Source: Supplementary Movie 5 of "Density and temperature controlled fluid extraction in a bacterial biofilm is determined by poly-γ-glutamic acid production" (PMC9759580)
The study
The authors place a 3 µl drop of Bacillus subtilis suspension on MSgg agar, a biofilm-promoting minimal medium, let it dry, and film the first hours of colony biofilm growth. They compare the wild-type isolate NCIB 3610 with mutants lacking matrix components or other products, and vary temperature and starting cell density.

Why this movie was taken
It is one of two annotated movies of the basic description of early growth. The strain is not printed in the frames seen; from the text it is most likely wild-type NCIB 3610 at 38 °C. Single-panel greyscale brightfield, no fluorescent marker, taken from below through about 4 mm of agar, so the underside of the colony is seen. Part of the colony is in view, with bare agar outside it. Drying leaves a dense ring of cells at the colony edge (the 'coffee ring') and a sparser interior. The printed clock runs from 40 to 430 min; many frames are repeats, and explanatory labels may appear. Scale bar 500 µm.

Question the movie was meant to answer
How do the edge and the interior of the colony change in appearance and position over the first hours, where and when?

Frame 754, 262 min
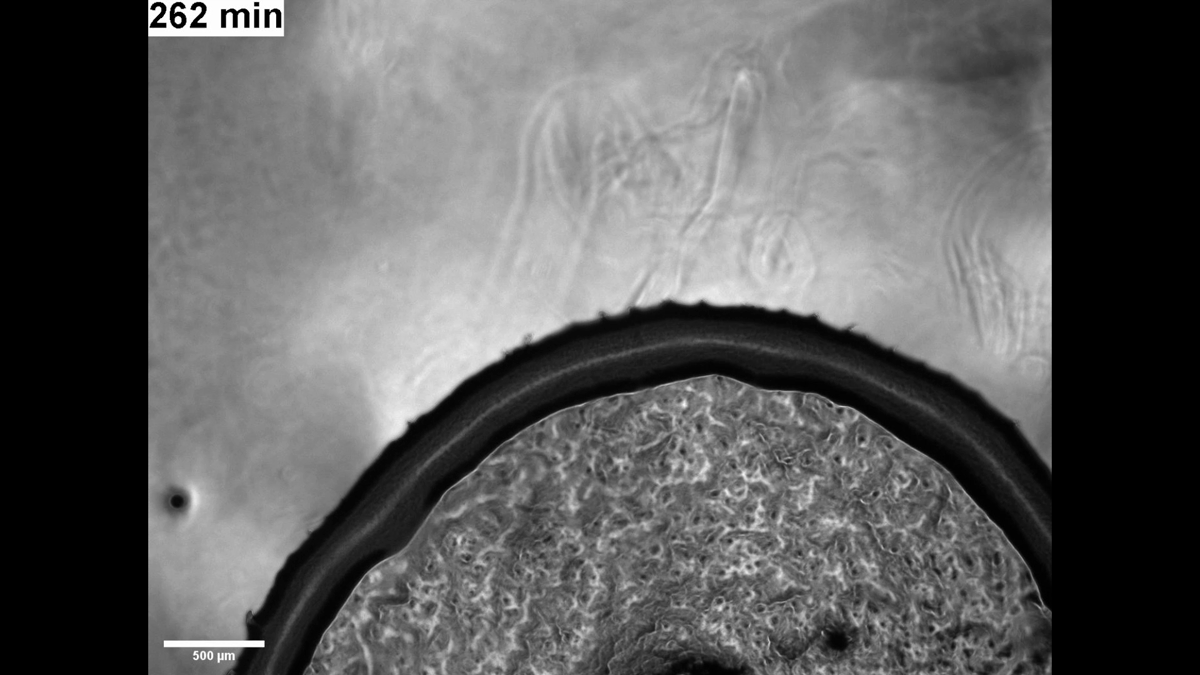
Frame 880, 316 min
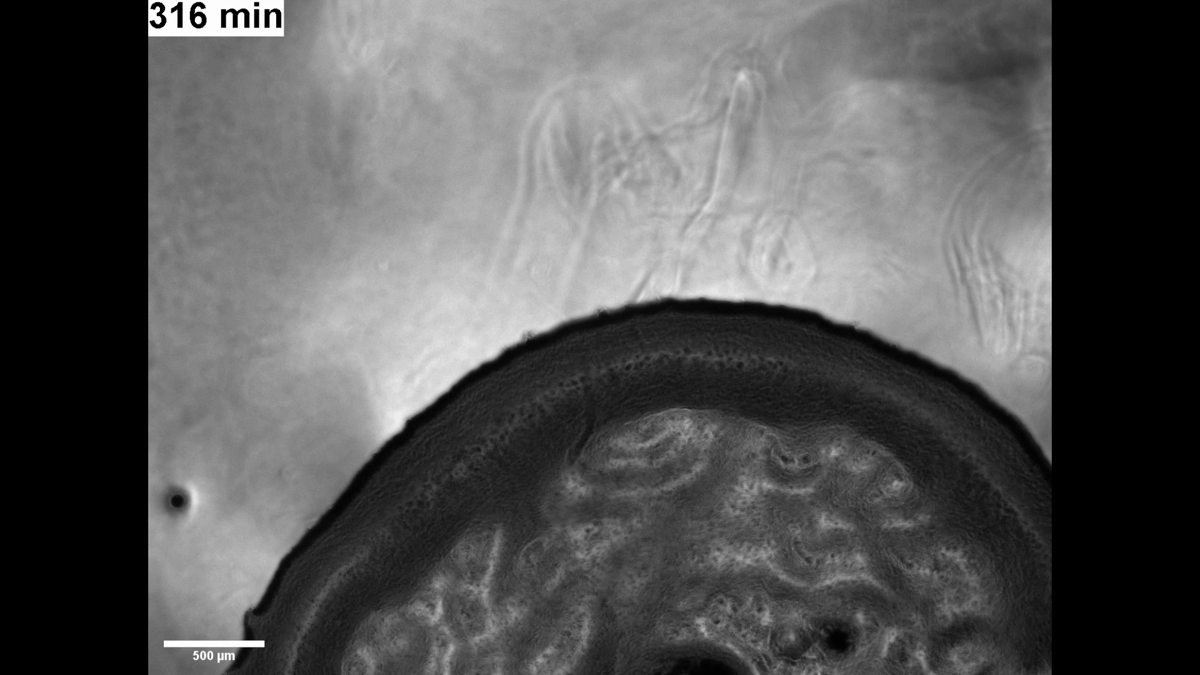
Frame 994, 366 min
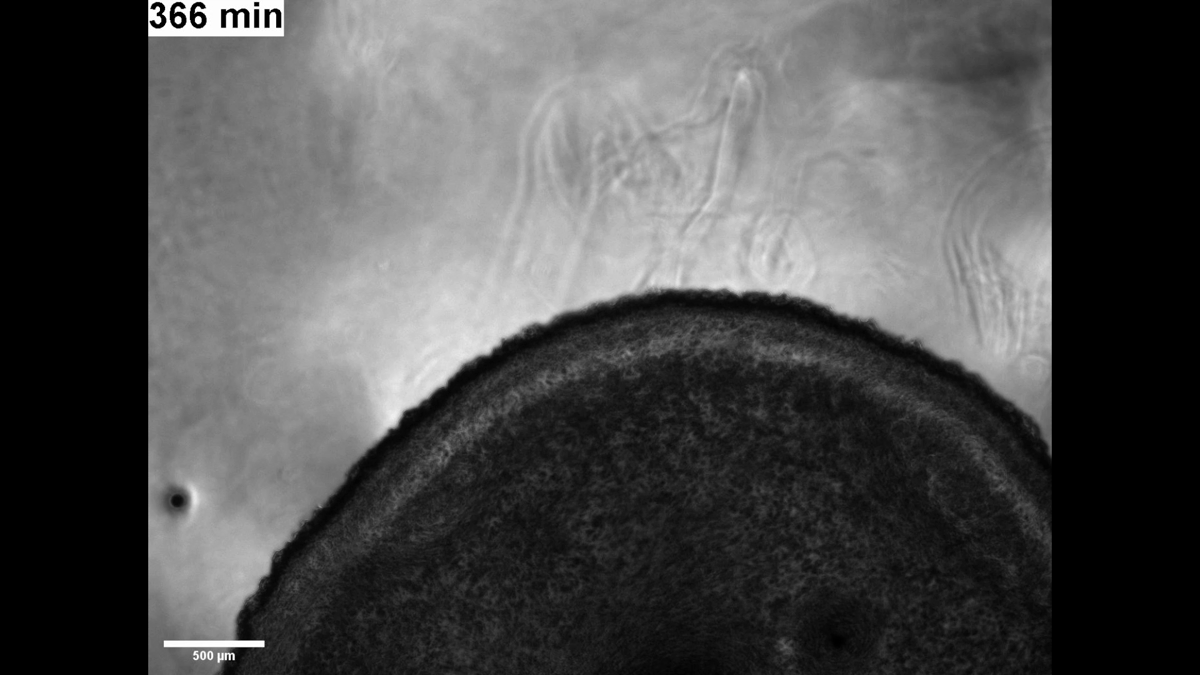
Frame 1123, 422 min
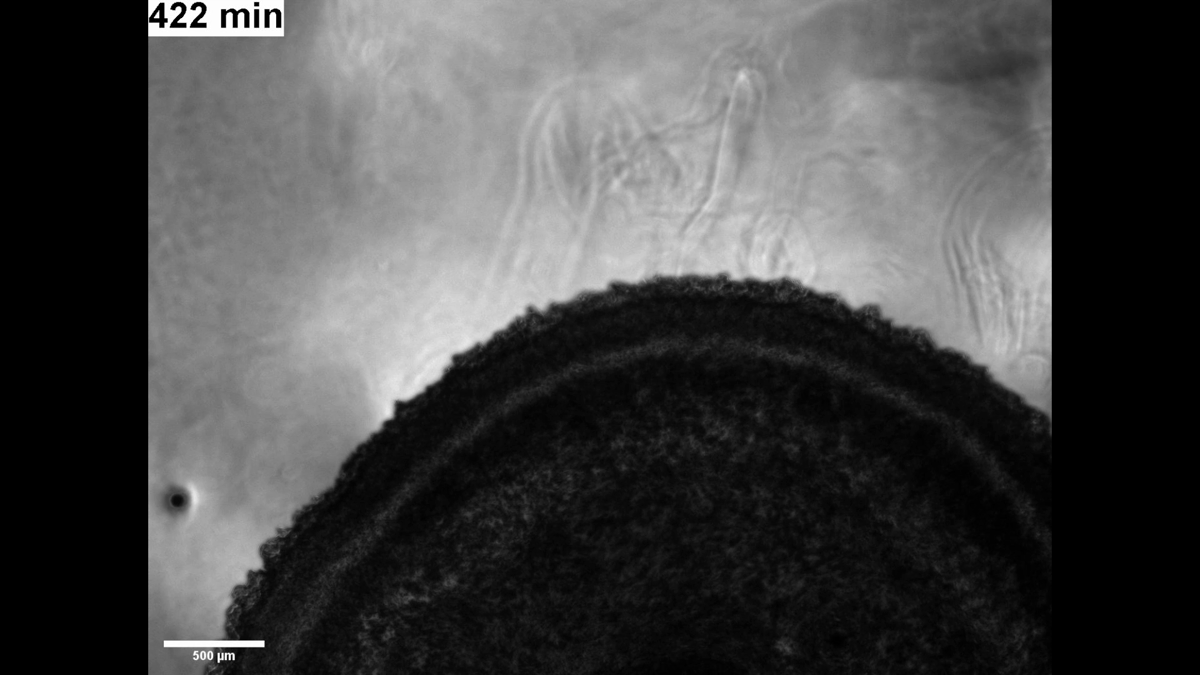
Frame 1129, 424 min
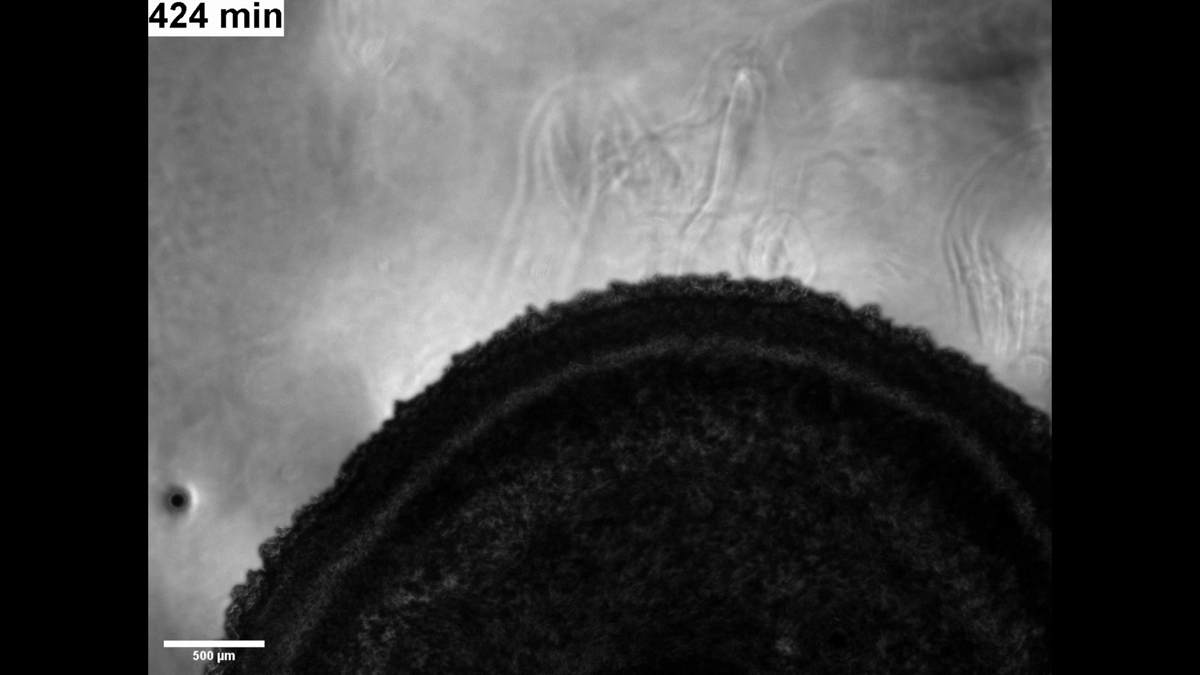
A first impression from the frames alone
Interior darkens quickly as the rim's inner border dissolves, perhaps because rim cells spill inward. Seen: the interior is still pale with bright swells at 302 min, clearly darker at 316-330 min, and nearly as dark as the rim by 344 min. Over the same minutes the rim's very dark flanks fade, and the bare agar hardly changes. The darkening follows loss of the sharp border. My notes credited division. The change spans about 40 min, probably around one generation, and comes with a paler rim, so transfer is an alternative: motile cells in the crowded rim disperse into the interior once the two fluids join. That would give the swimming phase a function, spreading founders trapped in the coffee ring back over the colony. Inference: flattening surfaces also change brightness, so cell transfer is not shown.

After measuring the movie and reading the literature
Colony interior darkens mostly in place
In the one colony filmed, the middle darkens quickly as its rim loses its sharp inner border, but most of it darkens at nearly the same time everywhere, which fits growth and surface smoothing in place better than cells spilling in from the rim, although no cells were followed.

A drying drop of Bacillus subtilis leaves a crowded rim and a sparse middle. The rim then draws up fluid and its cells swim. The first reader saw the pale middle darken as the rim's sharp inner border faded and the rim paled, and suggested that rim cells pour inward.

What is missing comes first. No cell was followed, no non-motile time-lapse was among the movies opened, and this is one colony. A rim-loss versus interior-gain budget did not settle the matter: depending on windows the ratio is 0.12-0.55 by 350 min but 0.41-1.21 by 320 min, so early transfer is not excluded by it.

The observation holds. Interior attenuation rises from 0.59 at 280 min to 1.75 at 360 min while agar barely changes. The rim pales mostly at its dark flanks, suggesting a fluid ridge flattening (inference).

Timing speaks against transfer as the main cause deep inside. Half-times lie between 314.9 and 319.1 min from 150 to 300 px, 0.75 mm, while the fluid front is plainly seen moving at about 2.8 µm/min. In 18 of 18 sectors the deep interior half-darkens at 317-323 min although borders fade anywhere from 284 to 313 min (rho 0.10), and in 7 of 18 deep darkening starts before the local border is half lost. Some measurements point the other way: darkening is earlier beside the border (312.6 min), later in the deepest bins (326-328 min, fewer sectors), and near-border timing tracks local border loss (rho 0.76). Local mixing or fluid advance over about 200 µm is therefore likely or possible, with its cause untested.

A dense ring is not needed for such darkening in the two independent time-lapses opened. A strip without one (Movie 21) passes through pale swells and then darkens alike at all distances from its edge, with drifting background as a caveat. In one sinR colony (Movie 9) the middle is dark before the edge, by a clumpier route. A bslA colony is still pale at 356 min, so timing varies.

The best account, inferred, is in-place growth plus surface smoothing; their shares are unknown, since attenuation even fell from 200 to 260 min.

The source paper already shows this. Fig. 1d has the dark interior, Fig. 2 limits fluid travel to about 300-450 µm, and Movie 6 labels the same minutes 'Interior growth opposes and stops fluid propagation'. PMC9486643 describes the ring's interior filling by growth. Interest is low.

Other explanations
(1) Rim cells spill in and are the main cause of deep darkening: about 10 %. For: rim paling coincides, rim cells swim (paper), early budget allows it, weak inward order at both ends of the depth range. Against: flat half-times from 150 to 300 px, no link to local border loss deep inside (18 sectors), ring-free darkening in Movie 21. Straight swimming at the paper's mean 2.1 µm/s crosses 0.75 mm in about 6 min, so fast mixing is not formally excluded.
(2) Mainly optical, flattening of swells with little added biomass: about 14 % as main cause. For: attenuation dips and rises with surface texture here and in Movie 21; rim paling sits at the flanks. Against: attenuation rises to about 2.5 by 410-430 min, after the swells have gone.
(3) Illumination drift: about 1 %. Against: agar nearly constant.
Compatible with any of these: local advance or mixing within about 200 µm of the border; the local timing link is seen, its cause is untested. Beads move inward at about 2.5 µm/min in the paper, about 100 µm in 40 min.

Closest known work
Nearest: PMC9759580 (source, opened): same recording and minutes, darkened interior shown, interior change labelled as growth. Left as new here: only the brightness timing by depth and sector, which argues against the proposed transfer.
PMC9486643 (opened, passages): NCIB 3610 drop with coffee ring, first 10 h, 20 % GFP cells; cells multiply and fill the ring's interior; GFP as density proxy. Same: in-place filling. Differs: no fluid front or rim-to-interior transfer in the passages read.
PMC12934947 (opened, passages): PGA-dependent dark fluid annulus with motility at the edge; whole interior dark without eps. Differs: no darkening kinetics or transfer in the passages read.
PMC6470179 (not opened, abstract in search): motile rings around colonies drive fluid transport; different geometry.

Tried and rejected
Repeated frames removed; illumination drift rejected. Rim/interior budget tried with eight settings and found too window-dependent to decide; earlier 16-19 % limit withdrawn. An inward wave was sought: flat from 150 to 300 px, but earlier at the border and later at 300-350 px. A brief faster change at 357-360 min coincides with the labelled onset of motility arrest and was not pursued. Movie 8 unusable as time-lapse control. Strain labels for Movies 5, 9 and 21 are inferred from text, figures and appearance. Single colony per condition.

